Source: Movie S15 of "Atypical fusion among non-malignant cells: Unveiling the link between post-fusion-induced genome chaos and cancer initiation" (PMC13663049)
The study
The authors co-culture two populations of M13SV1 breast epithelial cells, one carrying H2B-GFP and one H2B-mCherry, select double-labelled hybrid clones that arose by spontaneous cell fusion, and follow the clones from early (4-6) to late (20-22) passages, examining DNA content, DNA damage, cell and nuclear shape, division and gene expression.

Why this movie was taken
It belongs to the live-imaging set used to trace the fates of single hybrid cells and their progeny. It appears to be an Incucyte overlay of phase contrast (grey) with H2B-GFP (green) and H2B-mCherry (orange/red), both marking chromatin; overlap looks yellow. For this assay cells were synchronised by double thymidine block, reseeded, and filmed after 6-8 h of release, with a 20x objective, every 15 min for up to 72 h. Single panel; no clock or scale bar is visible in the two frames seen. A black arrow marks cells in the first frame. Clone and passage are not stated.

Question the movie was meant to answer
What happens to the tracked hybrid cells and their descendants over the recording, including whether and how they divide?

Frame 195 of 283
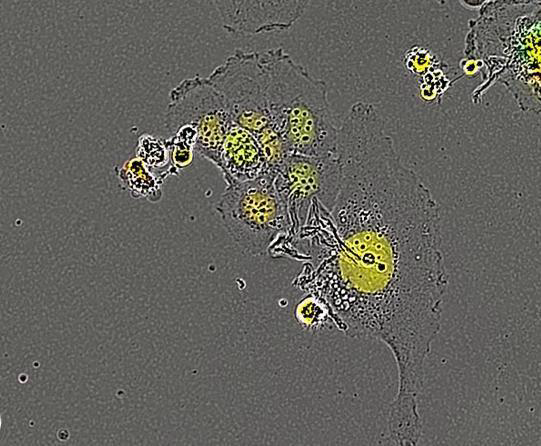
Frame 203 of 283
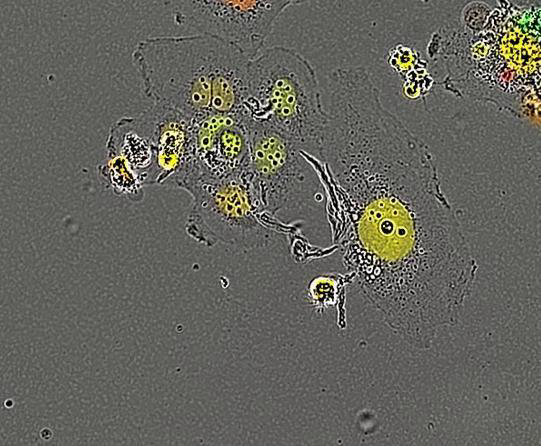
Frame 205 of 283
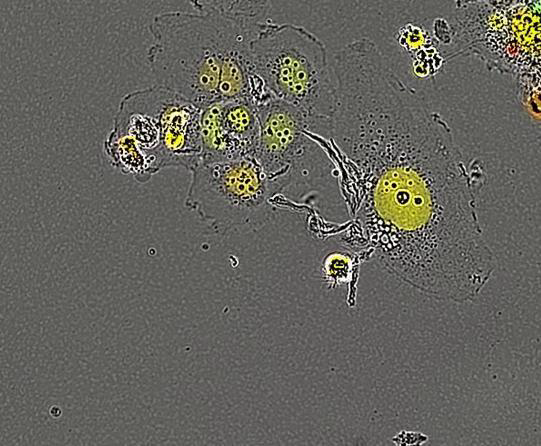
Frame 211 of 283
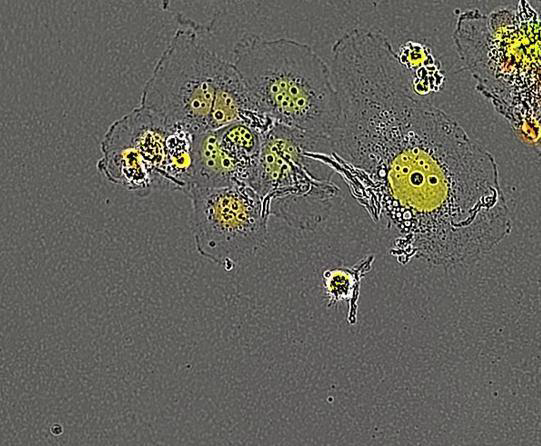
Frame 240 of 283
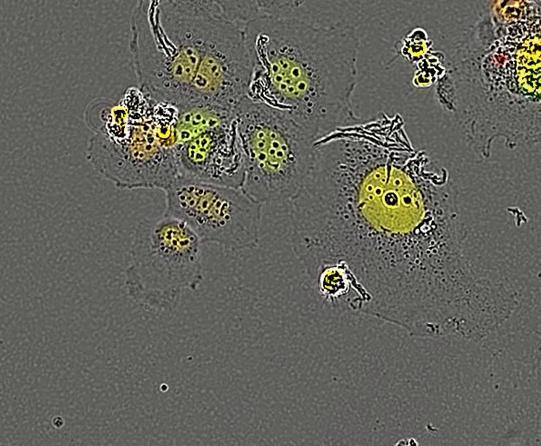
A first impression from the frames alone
Possible cell-in-cell structure (entosis) formed around mitosis, read in the notes as a binucleate cell. Seen: from about frame 195 a compact H2B nucleus sits in its own granular zone with a rounded boundary, clearest at frame 217. The broader nucleus beside it is pushed aside and looks curved or crescent-like (frames 209-233), and the compact nucleus changes position around it. Established: a rounded inner cell, its own cytoplasmic rim and a crescent-shaped host nucleus are typical of entosis. Entosis is known in non-transformed breast epithelium, can follow mitotic rounding, and an inner cell can block the host's cytokinesis. Inference: one rounded cell or daughter may have been internalised by a neighbour or sister around frames 187-195. The later unequal, multi-body separation (frames 255-258) could then come from a host dividing around an inner cell, not from surplus centrosomes alone. This would be a second route to abnormal ploidy after the original fusion. A binucleate cell under debris remains a live alternative.

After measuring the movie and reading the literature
One hybrid daughter cell may lodge inside its sister
In one pair of sister cells, filmed after their hybrid mother divided on a tilted axis, one stayed compact inside or in a pocket of the other for about 14 hours, but full enclosure could not be tested.

First, the limits. This is one pair of cells. Full enclosure needs a membrane marker or z-stack, and entosis needs adhesion, ROCK or LC3 tests; none exists for this movie.

What is seen is nonetheless distinctive. A GFP-richer hybrid cell rounds at frame 183 and divides at 187-190 on a tilted axis, one daughter out of focus above the other. They settle together. By 199 one sister has a broad flat nucleus; the other has a small bright nucleus with dense granular cytoplasm in a round outline. Colour excludes the orange lineage beside them (about 0.9 against 1.1-1.2), and following the division makes them sisters, though colour alone cannot.

For about 55 frames, some 14 hours, the inner sister does not spread. In seven of seven cleanly segmented frames its nucleus is smaller and brighter than a flat cousin's, and the partner's nucleus is more elongated. A circular line encloses nucleus and cytoplasm at 214-220 and 234. The compact body moves about 270 degrees round its partner's nucleus in under three hours. A real binucleate cell in the same field has two flat nuclei with a straight contact and no rim. Together these argue against a binucleate cell.

Three measurements do not help. Solidity, the direct test of a crescent, was lower than control in only three of seven frames, so the crescent rests on the eye and is intermittent. Automatic tracking of the granular cap was erratic. No wide vacuole is visible. A cell lying on its sister therefore remains a serious rival, at about one in four.

The ending is less certain. At 253-254 a long rounded outline holds two chromatin masses; a daughter-sized body leaves at 255, and a large body stays mitotic until about 259. I infer two divisions about an hour apart, but debris and a dividing neighbour allow one multipolar division. Blocked cytokinesis or altered ploidy is not shown.

The paper's searched text and Fig. 3 legend do not mention this; the Fig. 3 image was unavailable. Three other distinct movies gave no clear repeat. The nearest known work, Durgan 2017, already describes one daughter invading the other in mitotic entosis, and internalised MCF10A cells can be released, with released cells able to divide. What is left as new is the setting: one sister-in-sister pair among fusion hybrids. Its practical value is a caution that such cells could be scored as binucleate or refused.

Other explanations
1) Upper daughter lies on top of its sister, no internalisation: about 26%. FOR: it began on top; no z data; solidity is equivocal; a cell on top could also wander round the nucleus. AGAINST: bright rounded-cell halo gone by ~199, thin rim instead, cup by eye.
2) Binucleate cell after failed cytokinesis with debris above: about 7%. FOR: common in these hybrids; sister colour fits. AGAINST: rim, own granular cytoplasm, unequal nuclei in 7 of 7 frames, ~270 deg excursion, debris apart until ~243, and the real binucleate beside it looks different.
3) Dying engulfed cell: about 2%. AGAINST: nuclear texture normal to 246, no shrinkage.
4) For 253-260 only, one multipolar division rather than two staggered ones: about 40%. FOR: adjacent division and debris overlap there; final nuclei could not be assigned; the large body's size is by eye because the fit failed. AGAINST: chromatin still condensed ~1 h after the first separation.

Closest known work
NEAREST, opened: PMC5505699 (Durgan 2017). Mitotic entosis in adherent Cdc42-depleted 16HBE and in untreated MCF7 and HCT116; inner cell enters during or shortly after mitosis; one daughter may invade the other, both then entering a neighbour (Video 3). Misoriented division seen but judged unlikely to be causal; inner death is the main fate. Left as new: the setting only (one pair, undepleted non-transformed fusion hybrids, sister as sole host), plus apparent survival to division.
PMC10907354 (review, passages opened): crescent host nucleus; cites 12-18% release in MCF7/MCF10A, released cells able to divide, and 9% / 0.8% dividing inside. So survival and division of inner cells, even in non-transformed breast cells, is known.
PMC9816111 (abstract only): cell-in-cell in dividing neural progenitors, lengthened mitosis, cytokinesis abnormalities.
PMC5101832 (abstract only): stem cells fuse or enter by entosis; not progeny of fusion hybrids.

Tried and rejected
Solidity as crescent measure: against or neutral in 4 of 7 frames. Automatic cap angle: erratic (130, -51, 118 deg at 208, 211, 214), does not support smooth self-rotation. Watershed: failed in several frames (e.g. 199, 202, 220, 226, 241), excluded after inspection, which is a selection. Halo fit at 257-258: failed (radius 5 px, lower search bound). Colour: cannot tell sister from cousin. Final nuclei at 282: not assignable. Surplus centrosomes: not testable. Titles of other movies could not be tied safely to files (S4 and S13 requests gave an identical sampled frame), so content is described instead.

